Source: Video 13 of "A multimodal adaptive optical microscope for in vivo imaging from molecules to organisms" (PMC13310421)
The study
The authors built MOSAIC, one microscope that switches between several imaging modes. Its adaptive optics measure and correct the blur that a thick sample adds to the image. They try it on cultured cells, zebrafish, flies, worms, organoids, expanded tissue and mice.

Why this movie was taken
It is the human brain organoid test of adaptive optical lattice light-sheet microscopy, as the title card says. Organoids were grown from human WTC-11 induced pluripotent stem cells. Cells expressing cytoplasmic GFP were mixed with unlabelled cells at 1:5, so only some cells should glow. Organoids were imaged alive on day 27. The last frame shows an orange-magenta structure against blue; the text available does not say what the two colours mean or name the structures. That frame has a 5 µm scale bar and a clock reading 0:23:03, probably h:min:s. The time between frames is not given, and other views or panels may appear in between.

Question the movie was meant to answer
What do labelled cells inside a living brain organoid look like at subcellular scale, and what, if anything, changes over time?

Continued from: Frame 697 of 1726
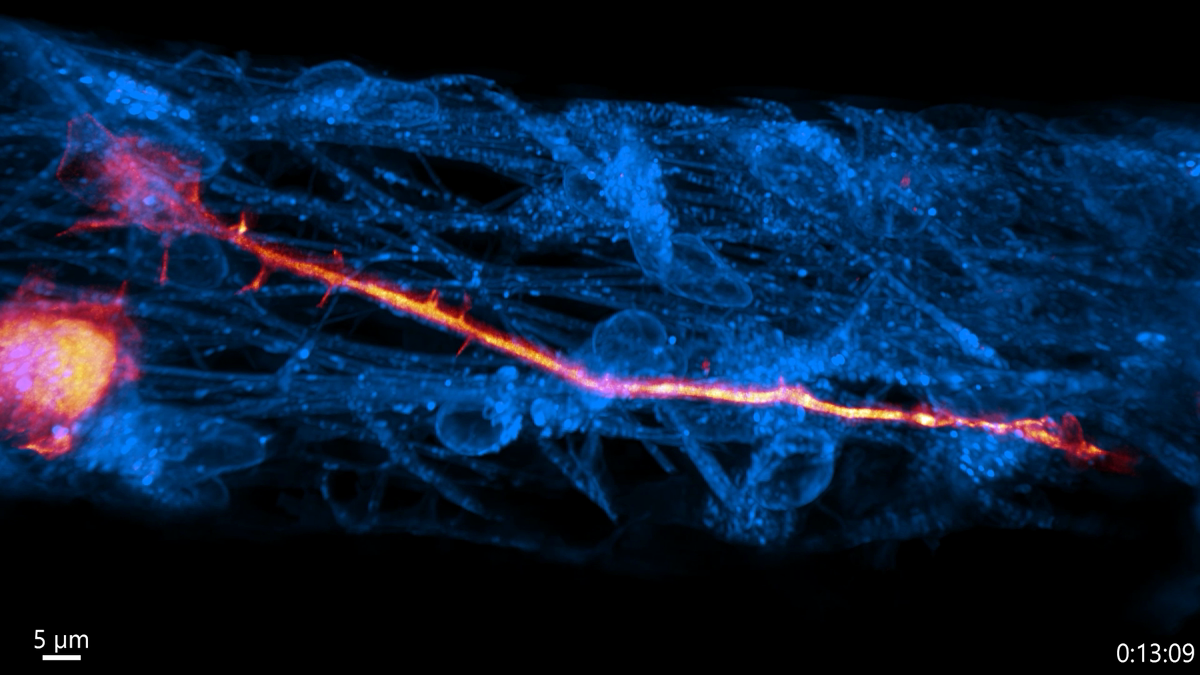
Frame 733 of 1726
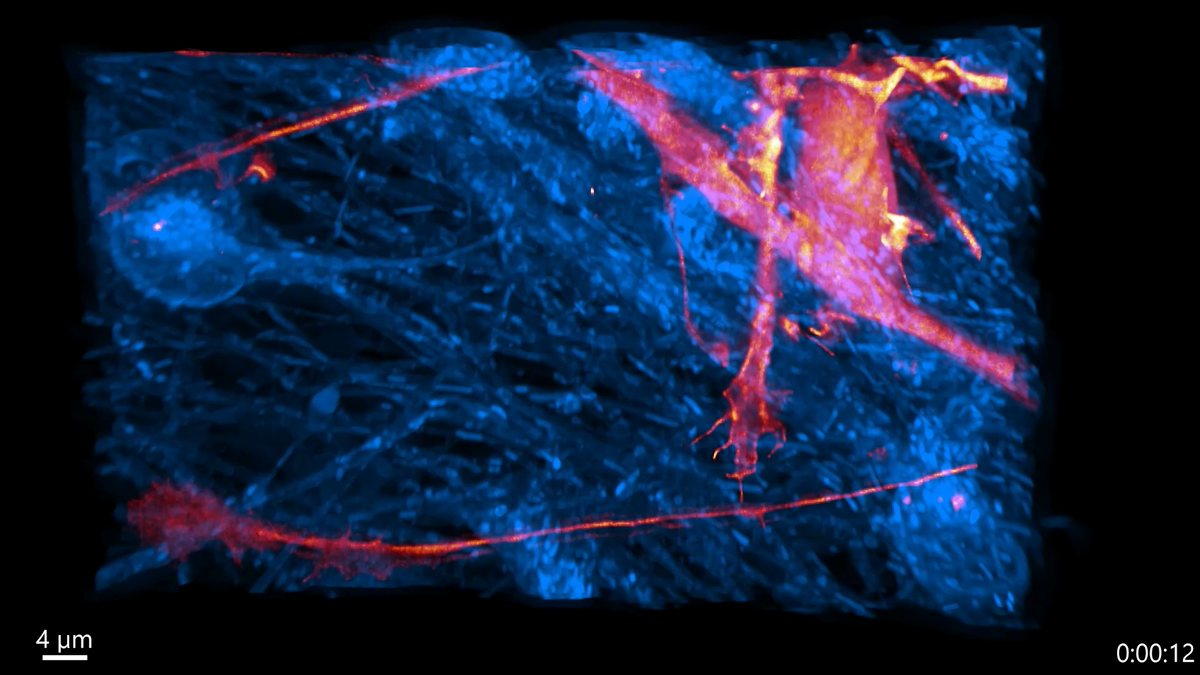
The system has been rewound to its start, so nothing regressed, and at 0:00:12 the view closes in on two growth-cone-like endings below the central knot. The short process I noted leaving the knot ends in a spiky palm about 8 µm across, with curved filopodia and one pointing straight ahead. That leading spike nearly reaches the long thin process below, perhaps sampling it as a track, though overlapping depths could mimic contact. The lower process is the paddle-tipped neighbour seen earlier, and its ruffled patch suggests actin also forms sheets behind the tip.

The knot is not just fibres, as I called it: it includes broad, spindle-shaped GFP cell bodies, perhaps progenitors or glia-like cells that neurites cross.

MitoTracker shows many distinct short rods in unlabelled cells, often parallel to processes, as expected for mitochondria carried along microtubules. Their elongated form at the start, against the rounder mix at 13 minutes around the large palm, fits partial fragmentation, although this is a different region.

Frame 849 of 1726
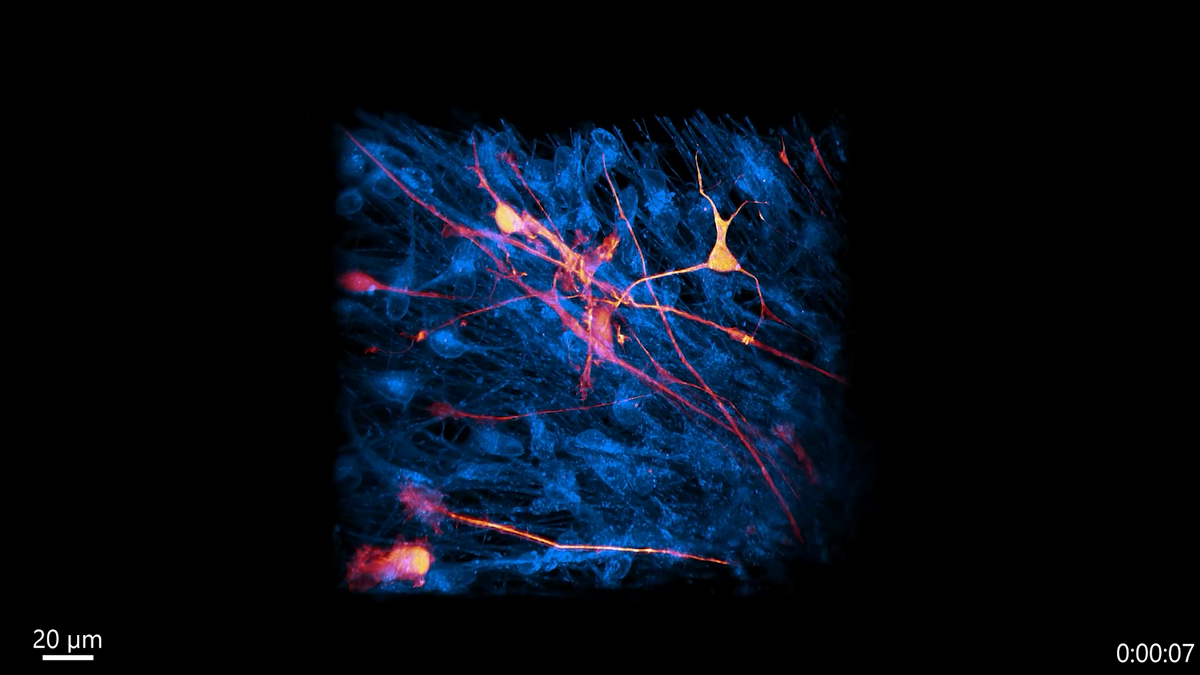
Over 13 minutes these neurites draw in their spread membrane without clearly advancing. The short process's leading spike reaches the process below within about a minute and appears to touch it for some five minutes, shortening and thickening as it does. It then lets go: a gap opens by 6.5 minutes and widens to about 2.5 µm, while the lower process keeps a small bend where they met. That resembles a growth-cone filopodium testing a possible track and failing to hold it, with actomyosin perhaps pulling on the contact, though overlap in depth could mimic touch. Meanwhile the spiky palm narrows by about five minutes and becomes two stubby lobes with bright GFP knots, as if contraction were pooling cytoplasm.

The lower process's shaft straightens and thins, and its ruffled patch shrinks but still carries fringes late on. The upper fibre develops a kink; the bright knob at its far end was already there in the first wide view, so it has slid into this crop rather than formed. The large spindle-shaped bodies hold their position.

In this same region, MitoTracker-marked mitochondria become slightly rounder on average, with many rods remaining, which supports partial fragmentation or swelling. Shared stress, possibly from imaging, seems plausible, since strong light on mitochondrial dyes makes mitochondria swell and round in other cells (PMC8161535), though growth cones also pause and collapse normally. The wider view then restarts at 0:00:07, so nothing has regrown.

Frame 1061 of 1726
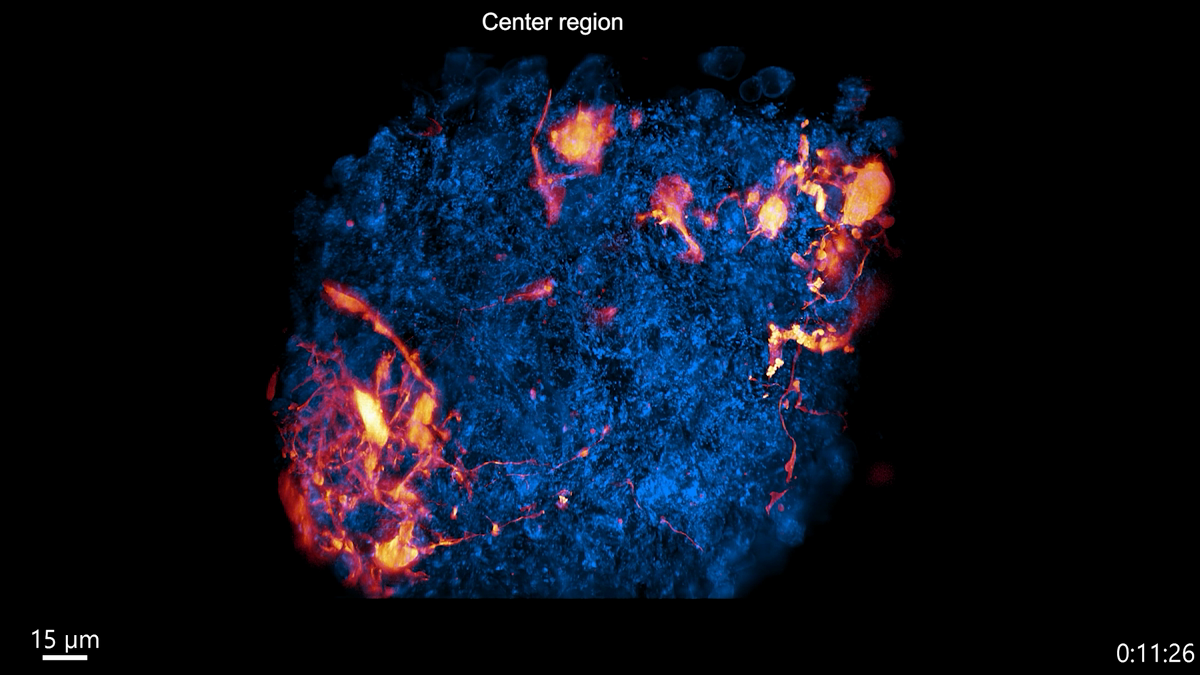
The wider outgrowth keeps its architecture over 13 minutes: cell bodies, the central knot and the large shaft stay in place while the growth-cone palm shrinks by roughly a quarter and fades. Any slackening of the shaft was therefore local, not a wholesale retraction. One process leaving the compact GFP cell beside the knot turns beaded within about seven minutes, and a neighbouring fibre gathers a bright end. Local pooling of cytoplasm or stress could produce such beads. Dimming of the forked cell is probably GFP bleaching.

The movie then moves to the organoid's centre, a different region, so the outgrowth has not transformed. Here cells and neurites form dense tissue, with MitoTracker resolving granular mitochondria almost everywhere, and rounded cells about 10 µm wide at the visible margin. Several GFP cells cluster on one side with tangled, thick processes, perhaps sister cells or progenitors entwined with young neurons. Thin, beaded processes leave this cluster and run over 50 µm through unlabelled tissue, probably neurites; beads could be normal varicosities or early stress. Opposite, GFP fills chains of bright globules beside rounded bodies, suggesting blebbing or dying cells. By 0:11:26 all of these persist; crossing processes separate, but the view is also turning, so movement is unproven.

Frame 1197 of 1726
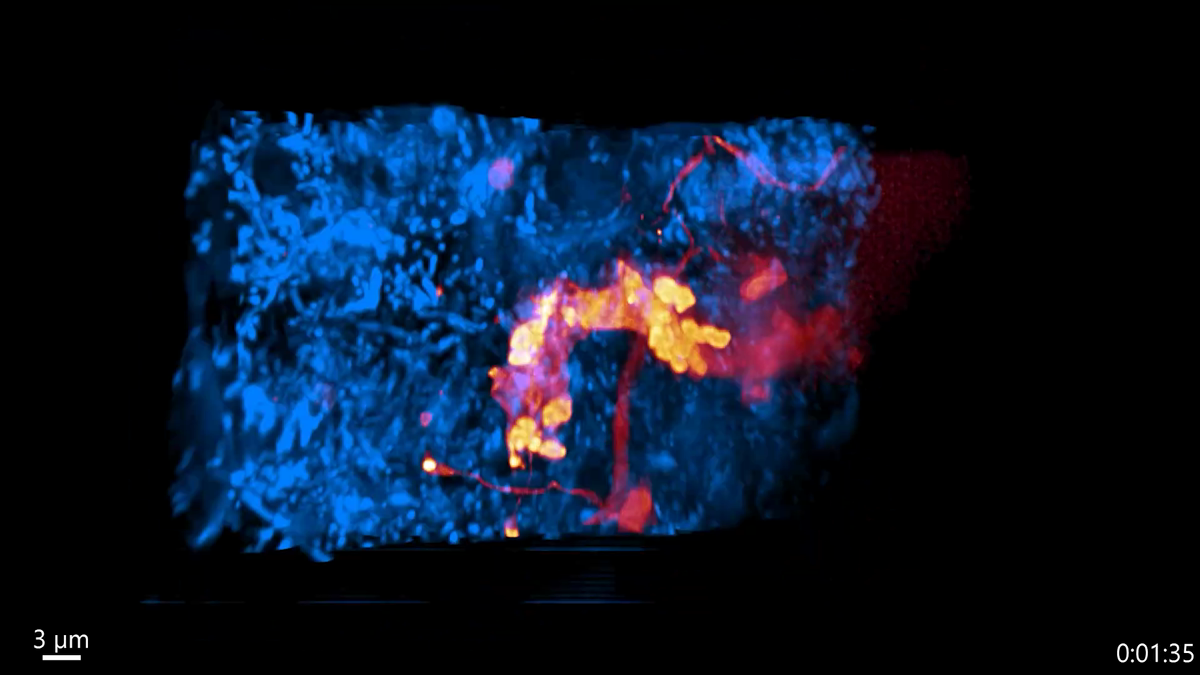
Dense central tissue keeps its architecture to 32 minutes: the GFP cluster, its long neurites and the isolated tapering cell stay in place, with no clear outgrowth or death. The cluster's brightest body dims, probably by bleaching, while MitoTracker's fine granular texture fades into haze with sparse dots. Mitochondrial rounding, depolarisation or bleaching could each contribute.

The movie labels one globule-bearing cell as blebbing, then rewinds and closes in. At 0:01:35, GFP fills an arched body nearly 20 µm across, studded with rounded lobes 2–3 µm wide, so they are blebs on one cell rather than loose debris. In other cells, actomyosin pressure pushes membrane off the cortex and cytoplasm flows in. Apoptosis is plausible, but stress or bleb-driven motility also fits until the lobes are followed. Because blebs are present this early, the later minutes of this recording did not start them, though any light exposure before the clock began is unknown. Neighbouring unlabelled cells still hold distinct mitochondrial rods, with some dots, so any distress is not yet uniform.

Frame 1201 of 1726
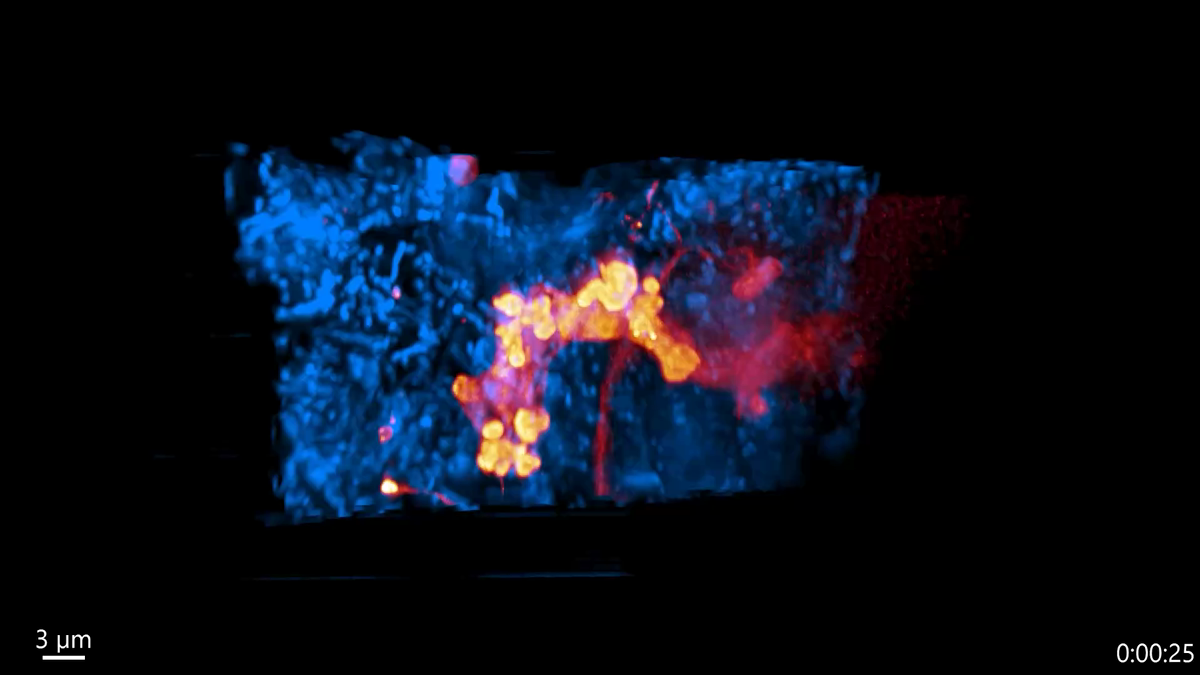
The blebbing cell is reshaping its surface on a scale of about a minute. The clock has run back to the start and now reads 0:00:25, so in this same recording the present moment comes about 70 seconds before the last one. In true time order, the flank carries a round bleb about 2 µm wide at 0:00:25 and only a small pointed stub at 0:01:35, while one end goes from a blunt lobe to a cluster of fingers; the arch itself is unchanged. In other cells, blebs inflate for 10–30 seconds, then actin reassembles beneath the membrane and the cortex is drawn back over one to two minutes (PMC4632591). Such cycling fits and argues against static apoptotic fragments, though the tilted view could exaggerate differences.

MitoTracker overlaps the dimmer GFP body more than the lobes, so the blebs are probably cytoplasm with few mitochondria.

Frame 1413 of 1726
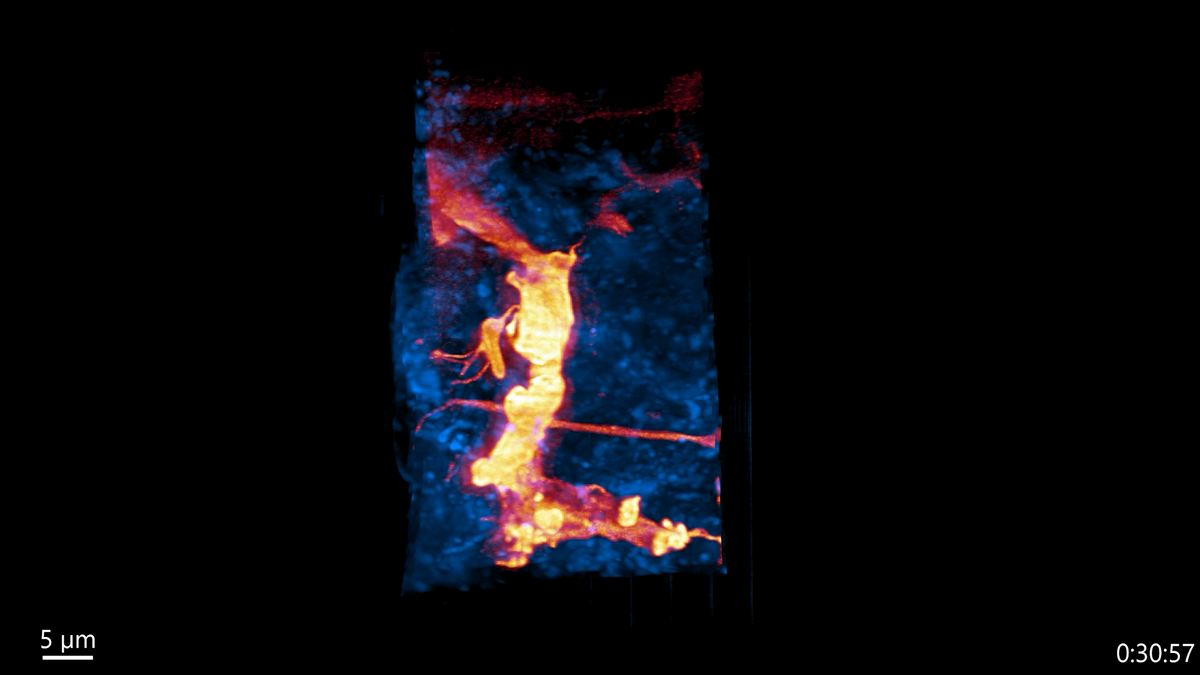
Over about 31 minutes the blebbing cell keeps remodelling its surface without breaking apart. The cluster of round lobes at one end becomes two blocky lobes by six minutes. Late on, a round bleb about 2–3 µm wide on the flank gives way within three minutes to a broad bulge, in nearly the same view. This supports repeated pressure-driven inflation and actomyosin retraction. GFP stays in the cell, so its membrane has not ruptured, but early apoptosis, in which caspase-activated ROCK drives similar blebbing, remains possible.

Rotation shows my arch was a partial view: the cell is an elongated, bent body with two arms, each roughly 20 µm long. A straight process persists beneath it, and a club-shaped lobe bears fine, splayed filaments, perhaps filopodia or retraction fibres.

In unlabelled neighbours, MitoTracker-marked mitochondria shift from a mix rich in rods toward ovals and dots by twelve minutes, with some elongated ones left. MitoTracker is then left out of the display from about 17 to 27 minutes, so its decline is not followed; when it returns, only a dim haze with dots remains. Distress may therefore have spread beyond this cell, although bleaching could explain the dimming.

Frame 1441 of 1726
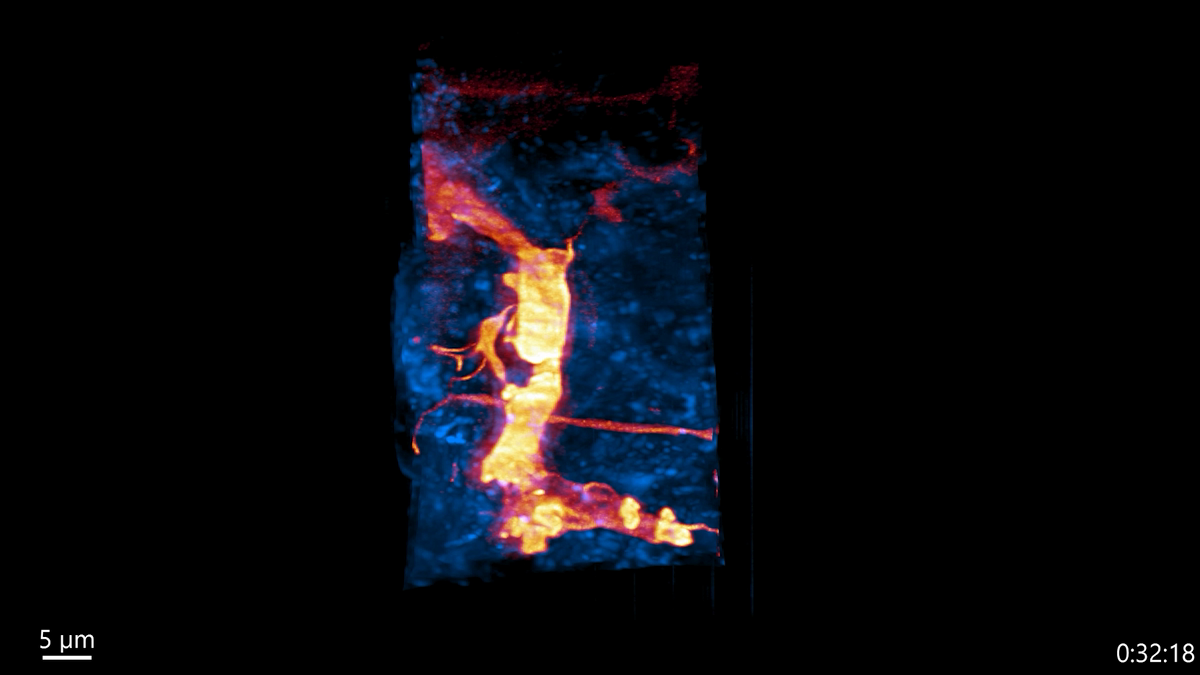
The blebbing cell is still powering its cortex after half an hour, and one flank bleb now runs through most of a cycle in nearly the same view. A low bulge at 0:30:57 becomes a rounded lobe about 3 µm wide, reaching roughly 4 µm from the body by 0:31:25, then shrinks to a small knob by 0:31:59. In other cells, pressure inflates such a lobe where membrane leaves the cortex, then new actin and myosin haul it back. That retraction needs ATP, so this cell probably still has energy, which argues against terminal collapse but not early apoptosis.

Blebbing is local and unsynchronised: along the lower arm, a blocky lobe and end cluster become an arc of round blebs, then two separate lobes, while a bleb near the bend flattens. The adjacent club-shaped lobe thins and tapers, though its fine filaments remain. No piece visibly detaches, and the straight process beneath stays put, so blebbing is not displacing its neighbour.

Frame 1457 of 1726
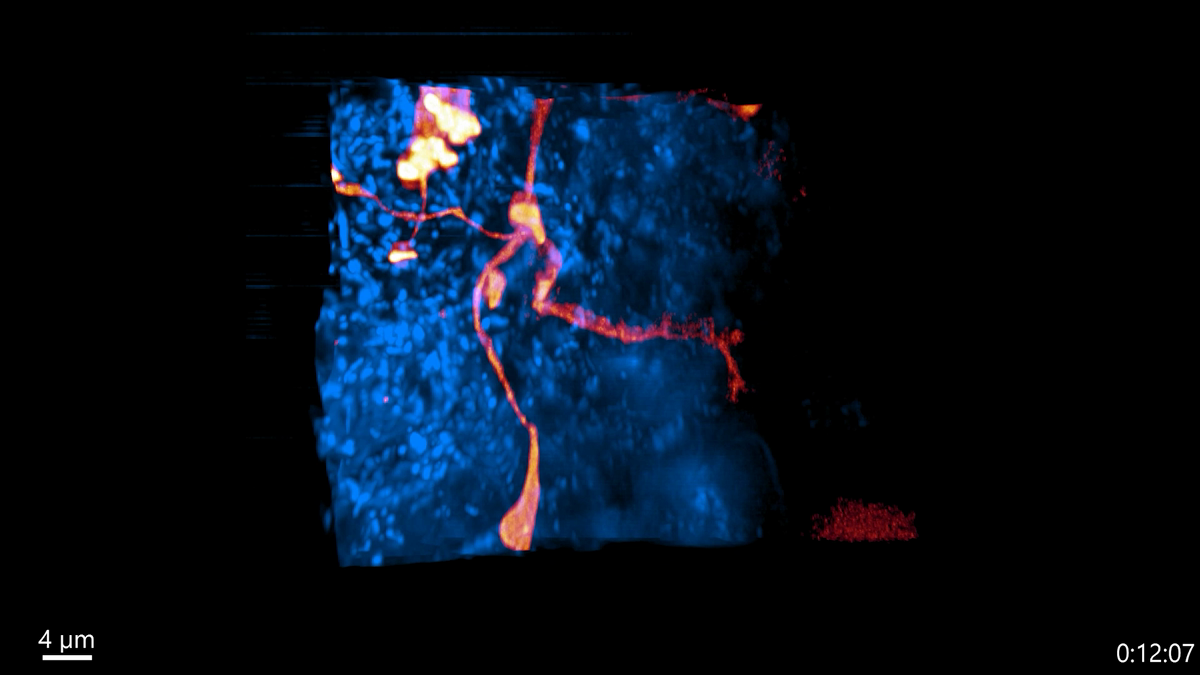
The straight process beneath the blebbing cell proves to be part of a branched arbor. The clock runs backward from 0:32:32 to 0:12:07, so apparent recovery or growth here is not real. The process reaches a GFP-filled node only 3–4 µm across, too small for a typical cell body and more likely a branch point or varicosity. Thin branches diverge from it: one carries a side bulb and a club-like swelling, another bends sharply and has ruffled edges. The node and main branches persist, so the scaffold is stable, probably held by microtubules, though overlapping fibres could mimic some junctions.

In true time order, the neighbouring arm's blebs rearrange while the side bulb appears to become plumper; tilt makes its swelling uncertain. MitoTracker shows many short, oval mitochondria at twelve minutes, so rounding was still incomplete; these give way to sparse dots and haze, consistent with fragmentation, depolarisation or bleaching. The arbor's persistence argues that mitochondrial change has not caused wholesale neurite collapse.

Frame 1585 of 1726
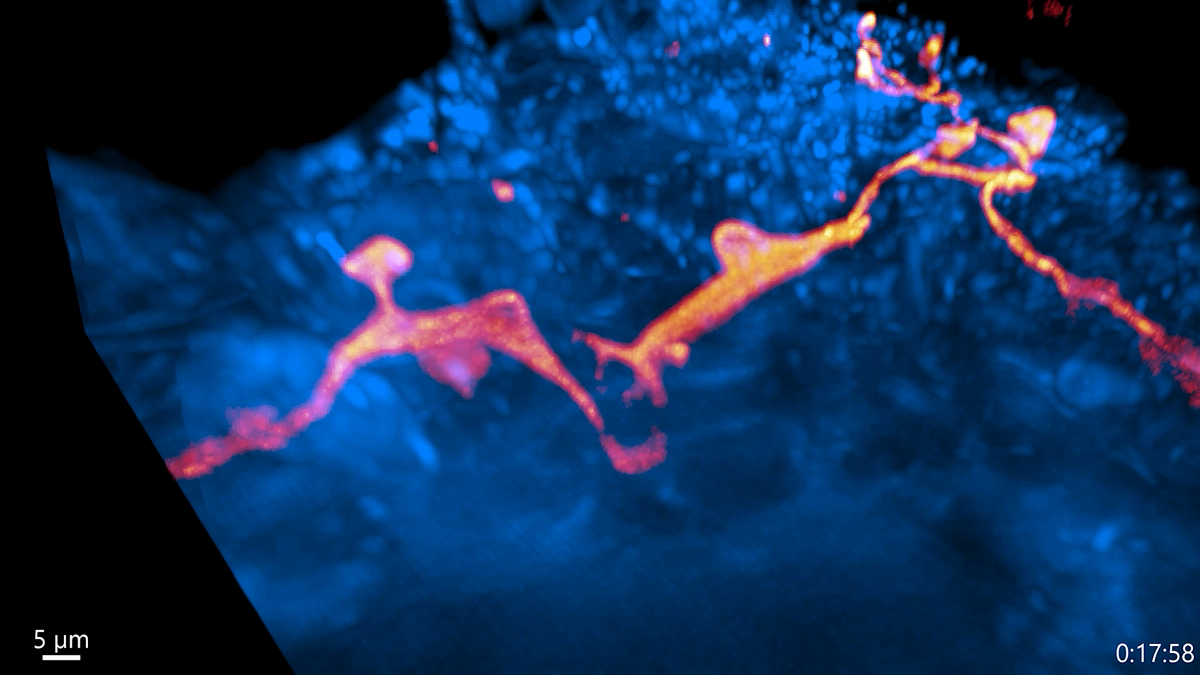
The branched arbor proves to be part of a larger, possibly polarised cell. The clock rewinds to the start and then runs forward to 0:17:58, and what I called a club-like swelling was only the cropped end of a thick spindle roughly 30 µm long, so the arbor's cell body may lie there. Its far end frays into short spikes, probably actin-driven protrusions. On its flank, a bulge visible by about eight minutes becomes a rounded lobe about 6 µm wide by eighteen. Local pressure or cytoplasmic flow could inflate it, but rotation may partly be exposing it.

A second GFP cell lies just beyond the spiky tip, bears a stalked knob by about fifteen minutes and stretches a frayed foot toward the spindle. At about twelve minutes a thin strand spans the gap between tip and foot, but it is gone within a minute, and by eighteen they lie about 5 µm apart. That looks like a brief, unstable touch between exploring protrusions, or a strand too thin to stay visible; overlap in depth is also possible.

Mitochondria marked by MitoTracker again shift toward rounder shapes without losing all rods. The smooth, weakly stained, rounded cells about 10 µm wide at the tissue margin were already present early in the recording, so turning the view exposes them rather than swelling creating them. The arbor nonetheless keeps its main branches.

